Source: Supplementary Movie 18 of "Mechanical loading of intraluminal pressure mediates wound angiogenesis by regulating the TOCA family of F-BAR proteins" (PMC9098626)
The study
The authors ask how mechanical forces, in particular the pressure inside vessels, affect endothelial cell behaviour and vessel growth. They use wounded zebrafish and an on-chip model in which human umbilical vein endothelial cells (HUVECs) form sprouts in a fibrin-collagen gel and hydrostatic pressure can be applied inside the sprouts.

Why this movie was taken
It is one of a pair (Movies 18 and 19) following Golgi position relative to the nucleus, a readout of a cell's front-rear polarity. Sprouts are mosaic: only some cells express EYFP-Golgi (green). Nuclei are stained with Hoechst 33342 (blue), over a grey DIC image. The pair covers sprouts before and after pressure loading; the available text does not say which condition this file shows. The red dots are not explained; they may be a position track. Widefield microscope, single panel, 46 frames, one every 15 min, clock 00:00 to 11:15 (h:min). Scale bar 25 µm.

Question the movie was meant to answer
Where does the Golgi lie relative to the nucleus in sprout endothelial cells, and does this change over time?

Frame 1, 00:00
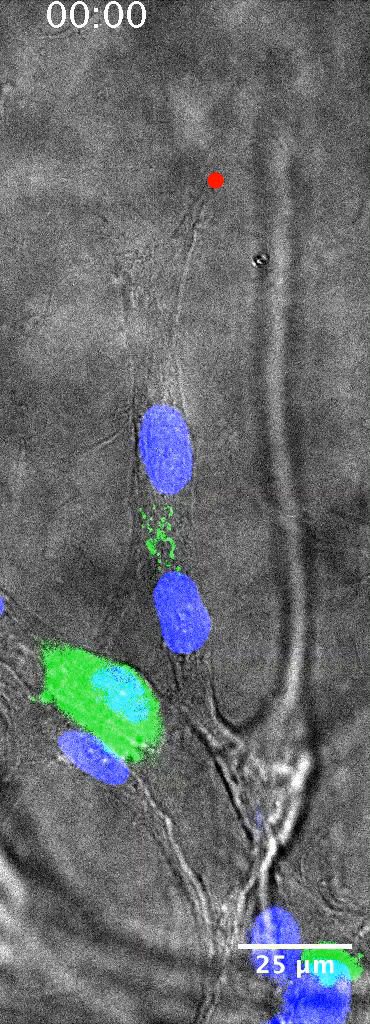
Endothelial cells have invaded the fibrin-collagen gel as a branched set of thin sprouts, extending from the parent vessel, which probably lies toward the scale-bar end. In such sprouts, a tip cell pulls forward on the matrix while follower cells migrate behind it, and a lumen can open that carries fluid pressure to their walls. In many migrating cells, the Golgi and the nearby centrosome sit ahead of the nucleus, supporting secretory traffic toward the front (PMC5898915). The experiment asks whether that axis holds or shifts over hours. This file carries no pressure label, but it is probably the period before loading, because its companion movie takes up the same sprout where this one stops.

At the start, the central sprout is slender and elongated, with two oval nuclei in single file along its axis and fine processes reaching well beyond the lead nucleus. The unexplained dot sits at the end of the longest process, so it probably marks the sprout tip. EYFP-Golgi forms a ribbon of fragments between the two nuclei. If it belongs to the follower, that cell is front-polarised; if to the leader, its Golgi lies behind its nucleus. DIC does not resolve the cell border, so how the Golgi moves with either nucleus should help decide. In the neighbouring branch, EYFP fills a broad cell body and overlaps its nucleus, perhaps from strong expression, so polarity there is unreadable.

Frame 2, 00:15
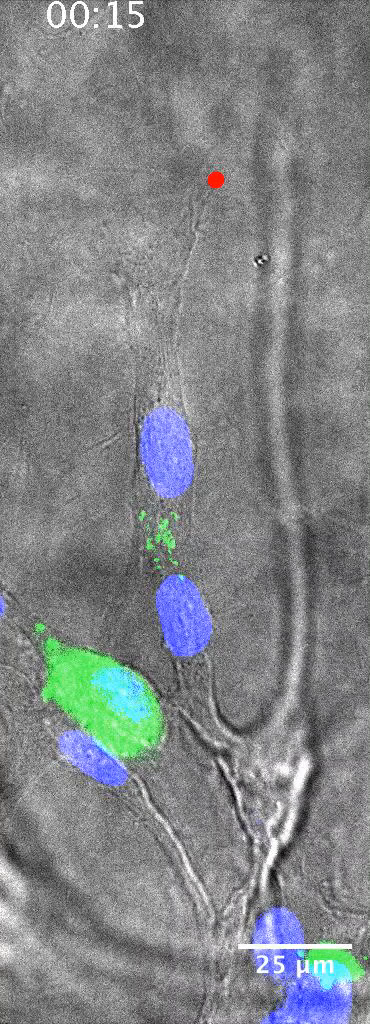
The central sprout holds its polarity and barely advances in these 15 minutes: both nuclei keep their places to within about a micrometre, and the longest process still ends at the same point. The EYFP-Golgi stays between the nuclei but changes form, from a looped ribbon to more separate clumps. Golgi stacks are continually rearranged along microtubules, so this may be ordinary remodelling, though a small focus shift could produce the same look. One fragment now touches the front end of the follower's nucleus, which slightly favours the follower as owner and hence a front-polarised cell. Overlap in a widefield projection cannot settle it.

The EYFP-filled cell in the neighbouring branch is more active. Its end away from the sprout base draws into a short knob, with a separate EYFP spot just beyond. This is probably a bleb or a thin process whose neck is too faint to see; a shed fragment is also possible. Its nucleus hardly moves, so the cell is reshaping its edge rather than migrating.

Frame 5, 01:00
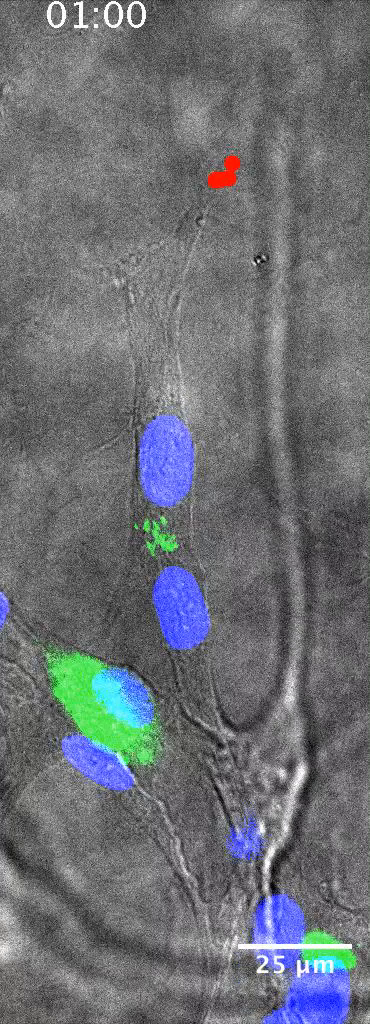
The central sprout extends its tip while the cell bodies behind it close up. The dots now form a path, supporting a tip track, and its end advances about 5 µm, mostly in the last 15 minutes. Behind that point, the leader spreads a thin lamella between its two front processes, probably widening its grip on the matrix. The follower's nucleus moves forward 1–2 µm while the leader's slips back about 2 µm, so protrusion is not yet carrying the leader's nucleus with it.

The EYFP-Golgi gathers into a tighter cluster but stays between the nuclei and no longer touches the follower's, so my slight preference for the follower as owner weakens; polarity remains undecided.

At the stalk base, grainy Hoechst signal builds up from a faint patch, probably another nucleus moving into focus, perhaps a cell entering the sprout. The EYFP-filled neighbour narrows and loses its knob and outlying spot, which fits a retracted protrusion, though weaker signal could contribute.

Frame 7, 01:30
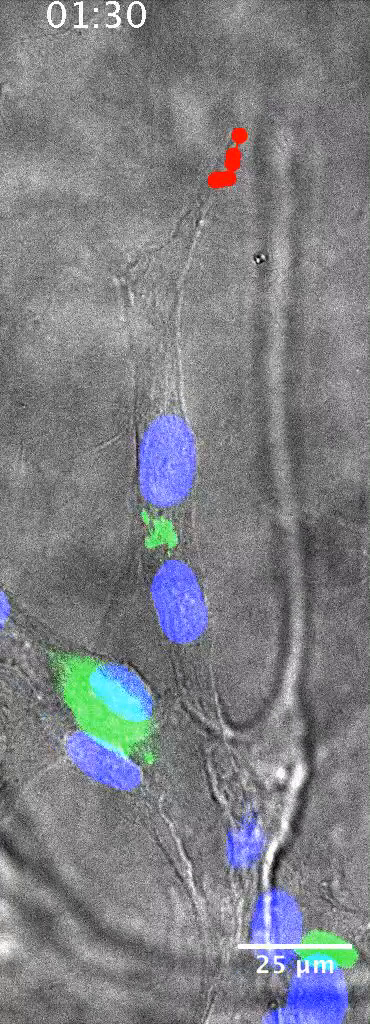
The leader keeps extending its tip while its nucleus stays put. If the dots track that tip, it advances about 2 µm in the first 15 minutes and 4–5 µm in the next, though the finest part of the process is barely visible in DIC. The leader is probably still building protrusion and grip on the matrix before hauling its cell body forward.

The follower's nucleus advances another 1–1.5 µm, narrowing the gap between nuclei. The EYFP-Golgi, now more compact, shifts forward by roughly 1 µm, keeping pace with the follower rather than the stationary leader. This slightly favours a front-polarised follower, but the shift is close to the change expected from compaction alone.

The EYFP-filled neighbour's signal recedes at its margins. At its stalk-facing end, a rounded lump already present at 01:00 is left as a small, nearly isolated spot. This is the opposite end from the earlier knob, so the cell is now probably thinning or drawing in its stalk-facing edge, leaving a narrow neck too faint to see. The Hoechst patch at the stalk base fills out without advancing, favouring a nucleus coming into focus over one migrating in along the sprout.

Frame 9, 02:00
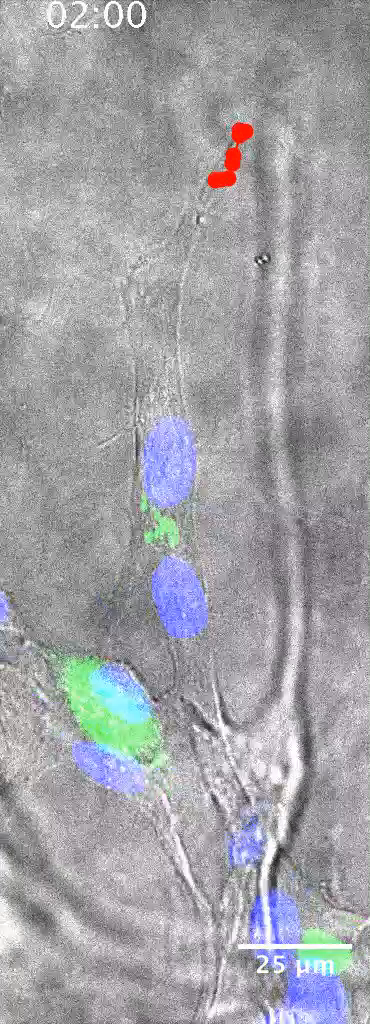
The leader's advance slows: if the dots track its tip, that tip gains about 1 µm and then shifts 1–1.5 µm sideways, so it is probably probing the gel more than pushing on. Its nucleus stays put, while the follower's moves forward about 1 µm, mostly in the second 15 minutes.

The EYFP-Golgi loosens again and reaches forward: one fragment now meets the rear flank of the leader's nucleus, while the main cluster stays in the gap and does not follow the follower's late step. That weakens my last argument for follower ownership. The leader could own this Golgi, making it rear-positioned, but projection could equally overlay two cells.

In the neighbouring branch, the EYFP-poor nucleus slides roughly 1.5–2 µm toward the stalk, and the adjacent EYFP cell's stalk-facing end extends the same way. The two cells may be moving together or being pulled along their shared branch. Rounded bright bodies appear at the stalk base, perhaps vacuoles, though changing DIC contrast could reveal existing ones.

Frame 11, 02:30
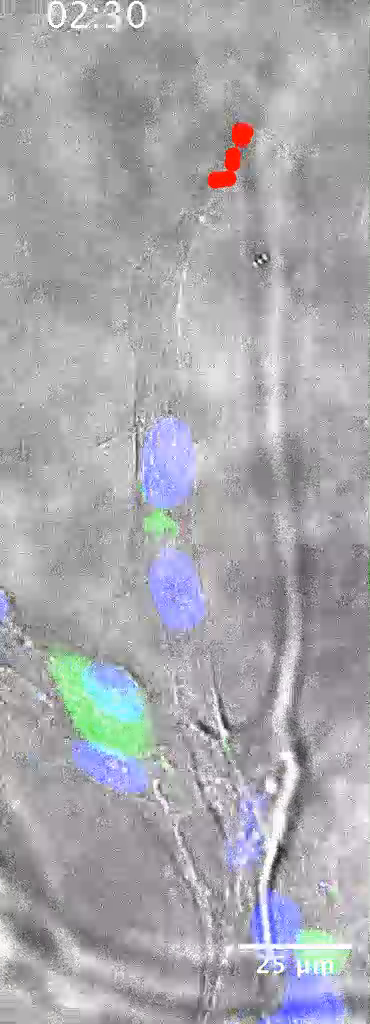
The follower keeps closing on the leader, whose advance has stalled. The follower's nucleus moves forward about 1.5 µm at a steady pace, while the leader's stays put and its tracked tip wavers within about 1 µm. The nuclei are now roughly 9 µm apart, so the sprout is compacting behind its tip, probably because the follower migrates in without the leader making room.

The EYFP-Golgi draws back into a compact cluster between the nuclei, with only a trace left beside the leader's nucleus. Most of its shift comes from the rear edge pulling forward, leaving a slightly wider gap to the follower's nucleus. Ownership stays undecided, and compression smoothing may exaggerate the compaction.

In the neighbouring branch, the EYFP cell and its overlapping nucleus slide about 2 µm away from the stalk, leaving a faint EYFP streak where its stalk-facing end was. Its EYFP-poor neighbour barely moves, which weakens my idea that the pair travels together. The stalk-base Hoechst patch lengthens toward the sprout, so nuclear movement is again possible.

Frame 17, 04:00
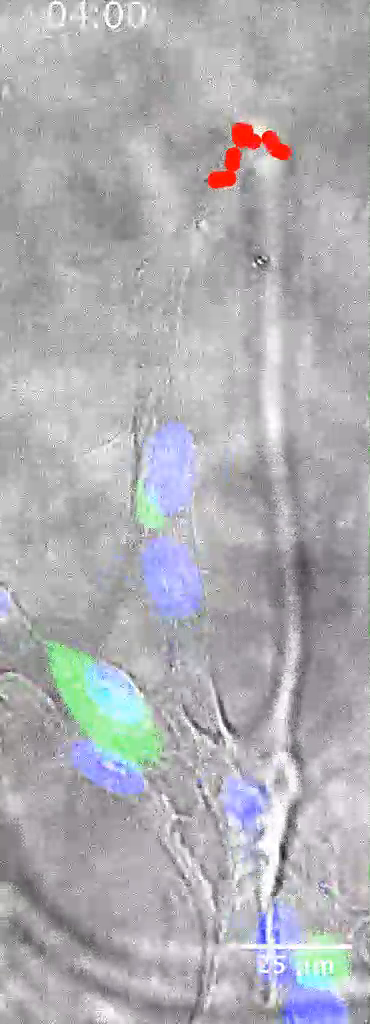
The leader's tip swings sideways while its cell body stays behind, so the sprout is probably re-aiming rather than lengthening. If the dots follow one tip, it moves about 10 µm, sideways and about 5 µm back, in steps spread from 02:45 to 04:00; the largest, 3–4 µm, falls between 03:00 and 03:15. The process there is too faint in DIC to exclude a switch to another one. The follower's nucleus advances about 2.5 µm as the leader's slips back roughly 1 µm, narrowing the gap to about 5 µm.

From 03:30, the EYFP-Golgi extends forward along the leader's rear flank. If the leader owns it, its axis is turning from rear toward side; if the follower does, its Golgi still leads its nucleus and may be squeezed forward. Ownership remains unresolved.

At the stalk base, the Hoechst signal rounds up as its rear fades and its front edges forward about 4 µm, fitting a nucleus pulling in its trailing part or a focus change. The EYFP-filled neighbour stretches back toward the stalk, its nucleus stationary, so its earlier slide was not sustained migration.

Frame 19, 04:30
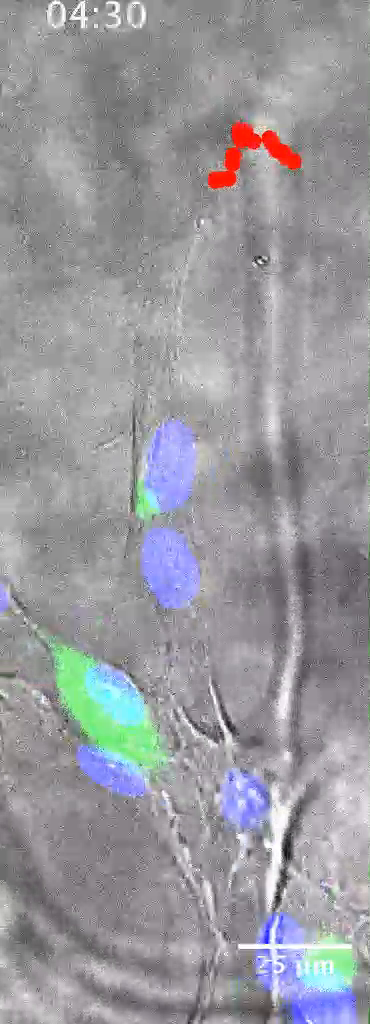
The follower keeps pressing up behind the leader and compresses the space holding the Golgi. Its nucleus advances about 2 µm, mostly in the first 15 minutes, while the leader's creeps forward only about 0.5 µm, so the gap shrinks to roughly 3.5 µm. The EYFP-Golgi's rear edge moves forward in step with the follower's nucleus, but its front stays against the leader's rear flank. The cluster therefore shortens and tucks further alongside the leader's nucleus. This mildly favours a juxtanuclear, rear-to-side Golgi in the leader, though a follower's Golgi squeezed forward would look similar.

The dots run another 2–2.5 µm sideways and backward and now lie about 25 µm past the last clear end of the leader's process. DIC shows nothing joining the two here, so either an extension too fine for this contrast spans the distance, with the tip still re-aiming sideways, or the dots follow something else.

At the stalk base, the grainy nucleus stays in place as the bright bodies behind it give way to a thin strand, probably a retracting tail. Its coarse Hoechst texture could reflect chromatin condensation, but no division figure is visible.

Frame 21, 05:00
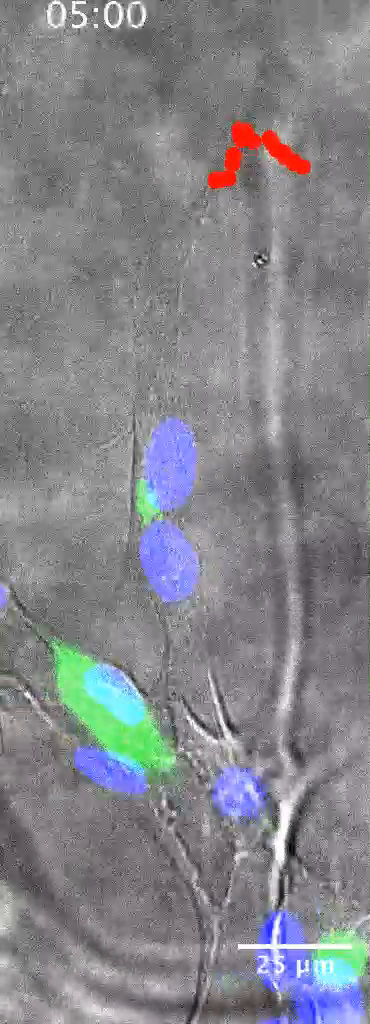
The follower keeps closing on a nearly stationary leader, but the Golgi between them is no longer simply being compressed. The follower's nucleus moves forward about 1.5 µm, and the gap shrinks to roughly 2 µm. The EYFP-Golgi keeps its front on the leader's rear flank while its rear edge extends back about 1 µm, so it now reaches both nuclei. That weakens my picture of a Golgi shortened by the advancing follower; ribbon remodelling is more likely. Contact with both nuclei leaves ownership, and therefore polarity, unresolved.

The leader's front process fades in DIC, through thinning or a focus change, while the dots run another 2 µm sideways and slightly back. With even the thicker part of the process so faint, a finer extension leading to them would not show, so whether they still mark its tip cannot be checked here.

At the stalk base, the grainy nucleus shifts about 1.5 µm sideways and slightly forward, as a clear gap opens to the strand behind it. The cell is probably thinning or releasing its tail. The EYFP-filled neighbour reaches slightly farther toward the stalk, its nucleus stationary.

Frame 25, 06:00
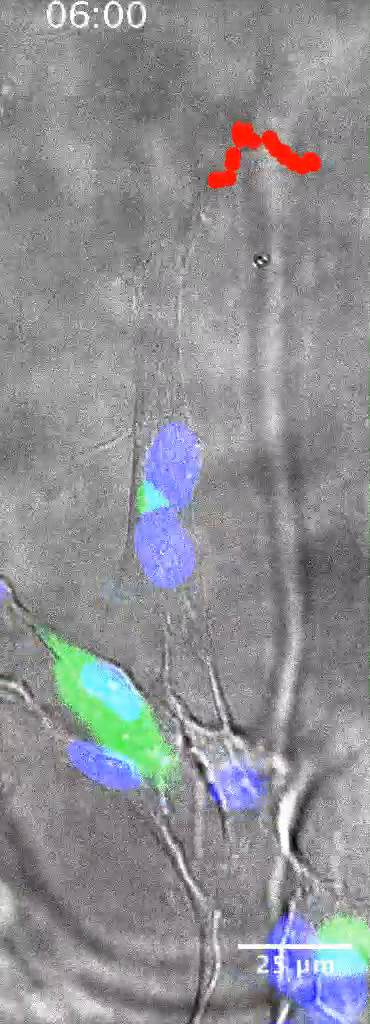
The follower closes the last of the gap and the cell bodies now abut. Its nucleus advances about 2.5 µm at a fairly steady pace until it meets or slightly overlaps the leader's in projection, while the leader's stays put. The EYFP-Golgi's rear edge draws forward about 2 µm, mostly in the first 15 minutes, and the signal then overlaps the leader's rear flank more. It stays in the notch between the nuclei, so the follower is not leaving it behind. A rear-to-side Golgi in the leader and a follower's Golgi pushed ahead both still fit.

The leader's front process is clearer again in its old position, so its fading at 05:00 was probably a focus change. The dots advance about 2 µm, then stall, still well away from it.

At the stalk base, the hooked strand behind the grainy nucleus disappears over 30–45 minutes, while the nucleus edges forward only about 1 µm, fitting tail release or retraction. The EYFP-filled neighbour lengthens at both ends around a nearly stationary nucleus, so it is spreading rather than migrating.

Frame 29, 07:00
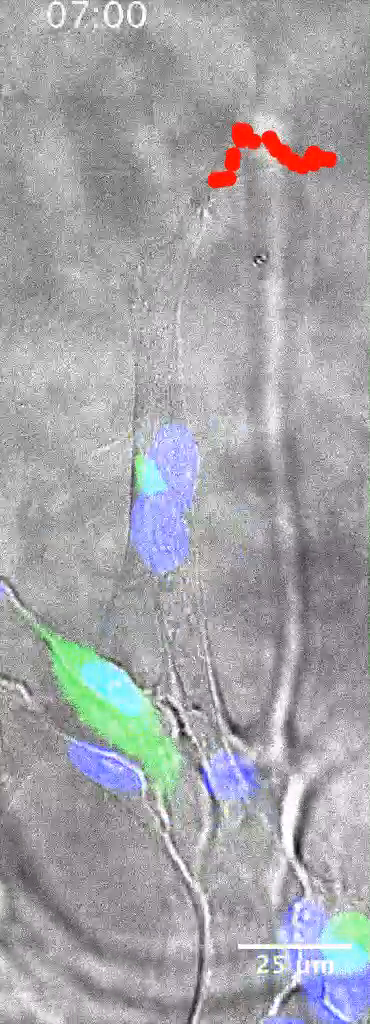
The central sprout's Golgi moves out of the notch and up beside the leader's nucleus as the follower pushes in behind it. The follower's nucleus advances about 3.5 µm at a fairly steady pace and now overlaps the stationary leader's nucleus, while the EYFP-Golgi shifts forward about 5 µm. For the leader, this would turn the Golgi from rear to side; for the follower, it would mean a Golgi still ahead of its nucleus. The Golgi travels with the moving nucleus but outpaces it, so active repositioning, probably along microtubules, fits better than pushing alone. Ownership is still unresolved, with the follower slightly favoured.

The clear part of the leader's front process stays put while the dots run another 3–4 µm sideways. If they mark its tip, a fine extension is lengthening sideways beyond that part, but none can be made out here.

At the stalk base, the grainy nucleus moves about 2–3 µm forward and sideways, mostly early. Behind it, near the parent vessel, another nucleus edges forward about 3 µm, mostly late. More cells may therefore be feeding the sprout, though focus could contribute.

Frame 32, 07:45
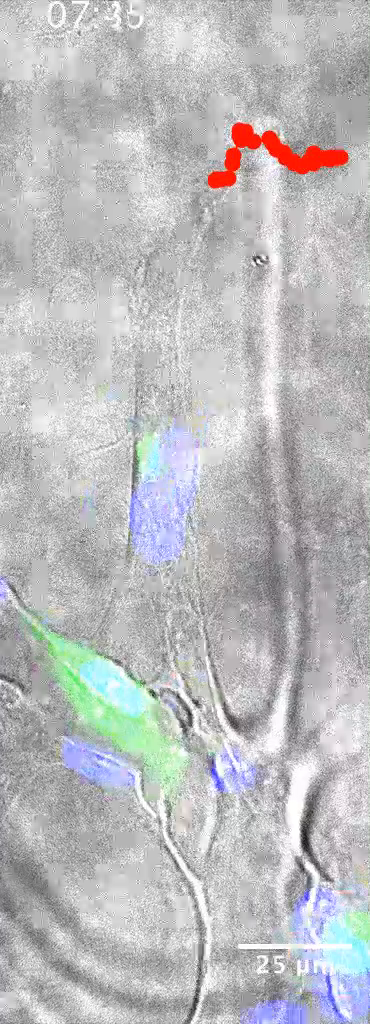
The follower is now sliding alongside the leader rather than stopping behind it, and the Golgi keeps to the front of this movement. The rear of the follower's nucleus advances about 2 µm while the leader's nucleus stays nearly in place, so the two overlap more, although washed-out contrast at 07:45 hides the boundary between them. The EYFP-Golgi climbs about 4 µm, from beside the rear half of the leader's nucleus to beside its front half. The follower remains slightly favoured as owner, which would make it front-polarised and perhaps starting to overtake; tip cells are overtaken repeatedly in aortic explant sprouts (PMC6594931). If the leader owns it, its Golgi is still swinging from rear to front, so ownership is not settled.

At the stalk base, the grainy nucleus keeps its front edge in place while its rear draws in about 2 µm, so it is shortening or tilting rather than advancing. Fine strands trail behind it, so my inference of completed tail release was probably too strong, though DIC contrast also changed. In the neighbouring branch, the EYFP-filled cell holds its place while the EYFP-poor nucleus drifts 1.5–2 µm away from the stalk.

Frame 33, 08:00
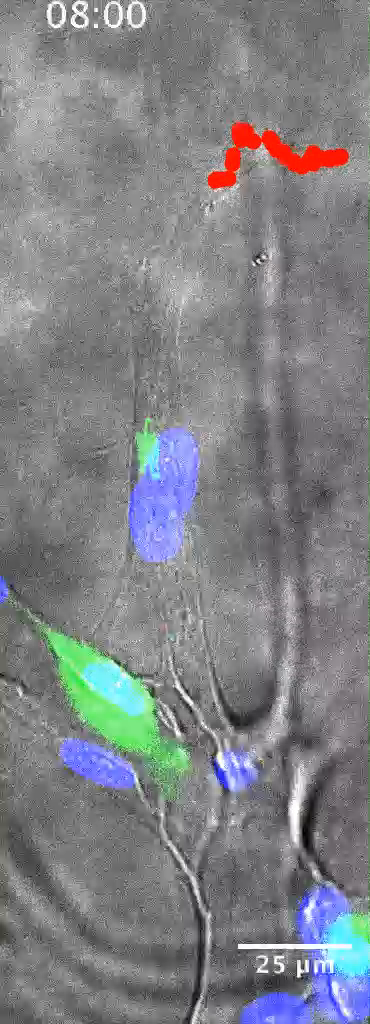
The central sprout's Golgi reaches past the front of the leader's nucleus while both nuclei stay put to within about half a micrometre. A thin EYFP-Golgi extension now projects about 2 µm ahead of that nucleus, while the main cluster remains along its front flank. The extension is probably a ribbon fragment or tubule drawn forward along microtubules, although the washed-out contrast at 07:45 could have hidden some of it. With the nuclei stationary, pushing by the follower's nucleus explains this step poorly. The Golgi is now forward of either possible owner's nucleus: partly ahead of the leader's, wholly ahead of the follower's. Its axis therefore points toward the sprout front even though ownership is unresolved. With contrast restored, the nuclei are still overlapped by about 3 µm more than at 07:00, so the follower's slide alongside the leader stands.

The stalk-base nucleus and the EYFP-filled neighbour hold position. Near the parent vessel, the next nucleus edges roughly 1 µm toward the sprout, mildly supporting continued cell supply.

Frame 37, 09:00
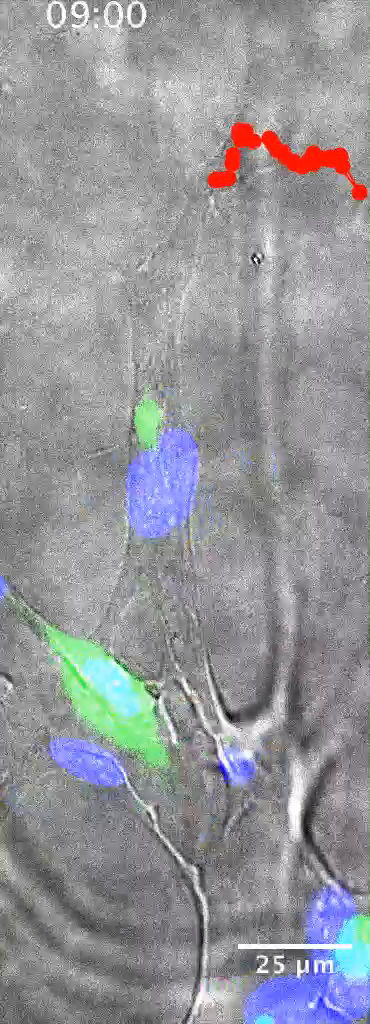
The follower carries its front side deep alongside the leader, and the Golgi moves with it. The rear of the follower's nucleus holds for the first 15 minutes, then advances about 5 µm with its fastest step at the end, while the leader's nucleus stays put. The EYFP-Golgi starts forward before that nucleus does, travels about 6 µm, and ends as a compact cluster mostly ahead of both nuclei. Its rear stays at the follower's front edge as its overlap with the leader's nucleus disappears. This strengthens the case for a front-polarised follower, with Golgi and probably centrosome preceding the nucleus. A leader Golgi completing a rear-to-front swing remains possible, since no border is visible.

The front process shows more clearly up to the track's first dots. The newest dot jumps about 9 µm further sideways at 08:30, and then new dots appear back near the old end of the path, so the jump was brief: a quick reach and withdrawal, or an uncertain end to a very thin process.

The EYFP-filled neighbour draws in its stalk-facing end, and the EYFP-poor nucleus drifts about 2 µm away from the stalk. At the parent vessel, one nucleus moves about 4 µm toward the sprout while the one ahead of it holds still.

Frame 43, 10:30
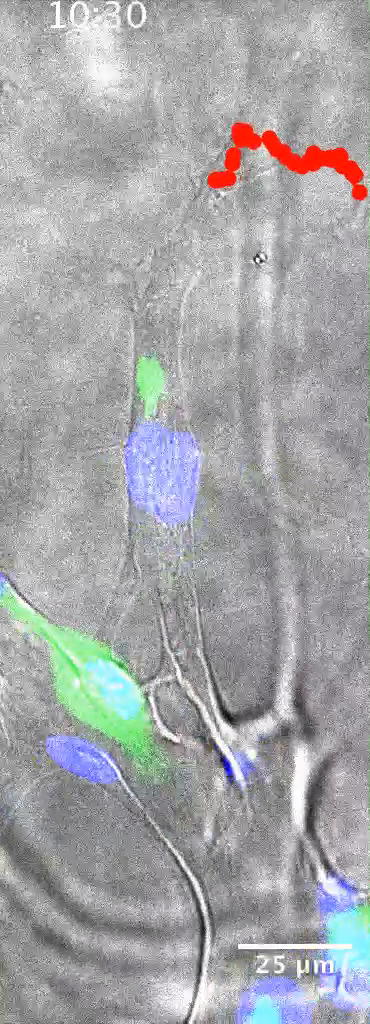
The follower draws level with the leader, and its nucleus now appears to edge past the leader's. The front of the nuclear pair on the follower's side advances roughly 6 µm, passing the leader's front at about 10:00–10:15 and ending some 3 µm ahead of it, while the leader's side slips back about 1 µm. The pair's rear gains about 3 µm, mostly by 09:45. The EYFP-Golgi runs forward about 9 µm and lies wholly ahead of both nuclei, joined by a thin tail to the follower's side. This further favours a front-polarised follower overtaking the leader, with the Golgi moving ahead before its nucleus catches up. Overlapping Hoechst signal still hides the exact nuclear borders, so a leader's Golgi remains possible.

Ahead of the nuclei, a fine process is now visible running sideways from the bend of the front process toward the dot path. The dots therefore probably do mark the tip of a long, thin lateral extension whose outer part is too faint to follow. The sprout is then still lengthening at its finest end while the nuclei rearrange behind.

In the neighbouring branch, the EYFP-poor nucleus drifts about 1.5 µm away from the stalk and its trailing process loses its kink, probably under tension. The EYFP-filled cell spreads along its outer arm, its nucleus almost still. The stalk-base nucleus holds position as its Hoechst patch shrinks, probably through tilt or focus.

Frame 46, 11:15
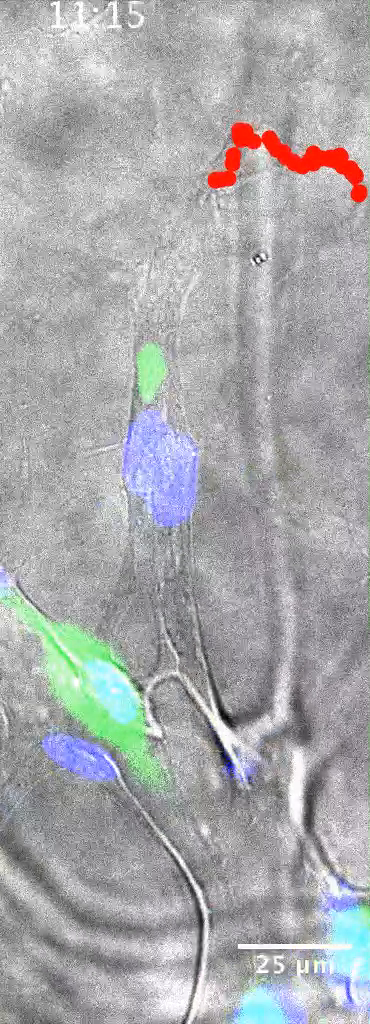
The follower's nucleus appears to pull ahead of the leader's, with the Golgi still in front, so the two cells are probably exchanging positions at the sprout front. The front of the Hoechst outline on the follower's side advances 2–3 µm, fastest in the first 30 minutes. The leader's side barely advances, turning the side-by-side pair into a stepped outline. The EYFP-Golgi gains about 3 µm at its front and draws in its thin tail within 15 minutes, then keeps about 1 µm ahead of the nucleus. Their matched advance further supports a front-polarised follower, probably with microtubules linking its centrosome, Golgi and nucleus. The unseen border still leaves room for a leader's Golgi that swung from rear to front.

At the stalk, the hooked strand's free end draws about 4 µm toward the EYFP-filled neighbour, mostly early, and its base becomes a smooth arch, probably under tension. That neighbour reaches slightly farther stalkward. The stalk-base nucleus stays put, so the follower's advance is not matched behind it.

